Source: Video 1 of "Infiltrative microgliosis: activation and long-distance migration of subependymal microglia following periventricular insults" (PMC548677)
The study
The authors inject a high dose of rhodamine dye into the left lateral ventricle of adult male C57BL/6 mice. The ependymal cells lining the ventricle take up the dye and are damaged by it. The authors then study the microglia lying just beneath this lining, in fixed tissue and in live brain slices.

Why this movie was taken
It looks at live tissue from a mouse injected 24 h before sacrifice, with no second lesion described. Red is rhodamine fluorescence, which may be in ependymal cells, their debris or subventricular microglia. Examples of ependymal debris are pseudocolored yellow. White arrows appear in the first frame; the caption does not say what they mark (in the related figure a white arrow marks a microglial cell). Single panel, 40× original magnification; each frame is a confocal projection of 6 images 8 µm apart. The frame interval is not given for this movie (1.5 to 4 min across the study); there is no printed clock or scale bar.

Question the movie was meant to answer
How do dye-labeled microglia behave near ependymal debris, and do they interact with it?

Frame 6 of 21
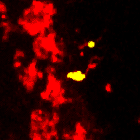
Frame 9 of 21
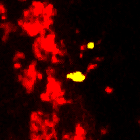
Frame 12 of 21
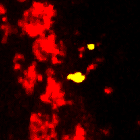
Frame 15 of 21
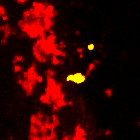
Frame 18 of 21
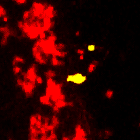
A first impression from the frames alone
A clump read as passive ependyma has a changing satellite and grows finger-like extensions. The notes treat the lining clumps as inert, but this edge remodels. A small labelled body beside the clump is compact in frame 4, elongated in frame 5, faint around frame 8 and bright again in frame 10. From about frames 14-15 the edge carries several short fingers, and by frames 20-21 a longer spur points into the tissue. The clump's bright core barely changes, so drift alone does not explain it. A dye-filled microglial cell pressed against or mixed into the damaged lining could do this, in which case the closest microglia-ependyma interaction would be here and not at the marked debris. Blebbing of a dying ependymal cell or movement through the focal planes is also possible.

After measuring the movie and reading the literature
A small spot beside dying lining cells moves
In one movie, one small dye-filled spot beside a clump of damaged cells lining a mouse brain ventricle reversibly changes shape, as part of a scavenging microglial cell might, but the clump's "growing fingers" were mostly there from the start and the one that lengthens does so no more than much of the slowly shifting lining.

Two tests would settle this finding, and neither can be run: looking at single focal planes, and staining for a microglial or ependymal marker. What follows concerns one spot beside one clump in one movie.

The dye kills the cells lining the ventricle, and microglia beneath them take up the dye with the debris. In a single red channel a dying lining cell and a microglial cell full of its remains look alike. The first reader asked whether a clump taken for dead lining is active.

Part of that holds. After removal of a 5.6 pixel drift, a small spot on the clump's tissue side is compact in frames 2 to 4, stretched from 5 to 13, and more compact again by 17 to 20. The cycle appears in 16 of 16 measurement settings, and its size, about 25%, exceeds five control places on the lining (5 to 18%) and resembles the microglia (17 to 22%). Its brightness also varies most among 257 lining windows. Against this, peak brightness shows no significant order in time, mean brightness only a weak one, and four of the five control places also drift smoothly in shape, though less.

The growing fingers hold up poorly. Two of three are not growth: the lower one is present from frame 2 and does not lengthen, and the upper one is the spot itself lying against the clump. The third, a spur, gains about one and a half to three pixels. But 105 of 243 lining windows change as much, some brightening and some fading. With planes 8 µm apart, slow movement through focus is the simpler reading. The core is saturated, so its calm proves nothing.

My best reading, a little under even odds, is that the spot is part of a dye-laden microglial cell at the edge of the damaged lining. The shape change is seen; the cell type is inferred; contact and engulfment are untested. Local focal movement or a blebbing, dying ependymal cell would also do. Nothing shows that this is the closest interaction.

The paper shows this field in Figure 2c with the clump unmarked, reports the general event, and describes strong microglial activity at the ventricle after tat. None of its other figures shows this clump, and none of the four other movies offers a comparable case. A rat study saw microglia-like cells apparently pushing between ependymal cells in fixed tissue. What remains new is one more candidate example of a known behaviour.

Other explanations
1. Local movement through sparse focal planes, tilt or uneven drift (about 30% for the satellite, about 65% for the spur). For: planes 8 µm apart, uneven drift, 105 of 243 lining windows change as much as the spur, 4 of 5 control boxes drift smoothly in shape. Against, for the satellite: its change is reversible and larger than in the controls, and does not follow whole-frame brightness (rho 0.25, p 0.28). Its link with sharpness is weak but not negligible (rho 0.41, p 0.08).
2. Blebbing or fragmentation of a dying ependymal cell, or a loose debris particle (about 20% for the satellite). For: ependyma at 24 h is swollen, ragged and pyknotic; the satellite stays in place. Against: slow stretching and return is less typical of a bleb, but no marker excludes it.
3. Noise or compression (under 5%). For: peak brightness alone is unstructured. Against: the shape cycle in 16 of 16 settings.
4. Photobleaching (under 2%): frame mean 54.7 to 53.7 from frame 2 to 21.

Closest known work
Nearest: PMC548677 (source, opened): same field, same kind of event (SVM process moving at ependymal debris). Left as new: only one further candidate spot, at a lining clump the authors did not mark, with no proof of its identity. PMC4362343 (opened at passages): IBA1+ cells beneath the ependyma seem to penetrate between ependymal cells after neuraminidase in rat; fixed tissue, not live. PMC7986511 (opened at passages): activated microglia contribute to ependymal death in co-culture; no process imaging. PMC4553390 (abstract only): live microglial engulfment of dying neurons in zebrafish; different target. PMC9290563 (abstract only): live imaging of the mouse subventricular zone; dying ependyma not mentioned in the part shown.

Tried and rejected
Rigid drift as full explanation: rejected, the satellite still changes after clump and warp registration. Bleaching: rejected. Whole-frame brightness as driver: no significant correlation, but local focus change cannot be excluded. Spur growth as a specific event: rejected as a claim, 105 of 243 windows change as much. Per-patch correlation against lag gave the same ordering for the lower arrowed cell but depends on contrast, so I relied on intensity-matched pixels. Exact frame interval: not established; 1.5 min is plausible from the 4.5 min spacing of Fig. 2c but unproven, so no speeds are given.

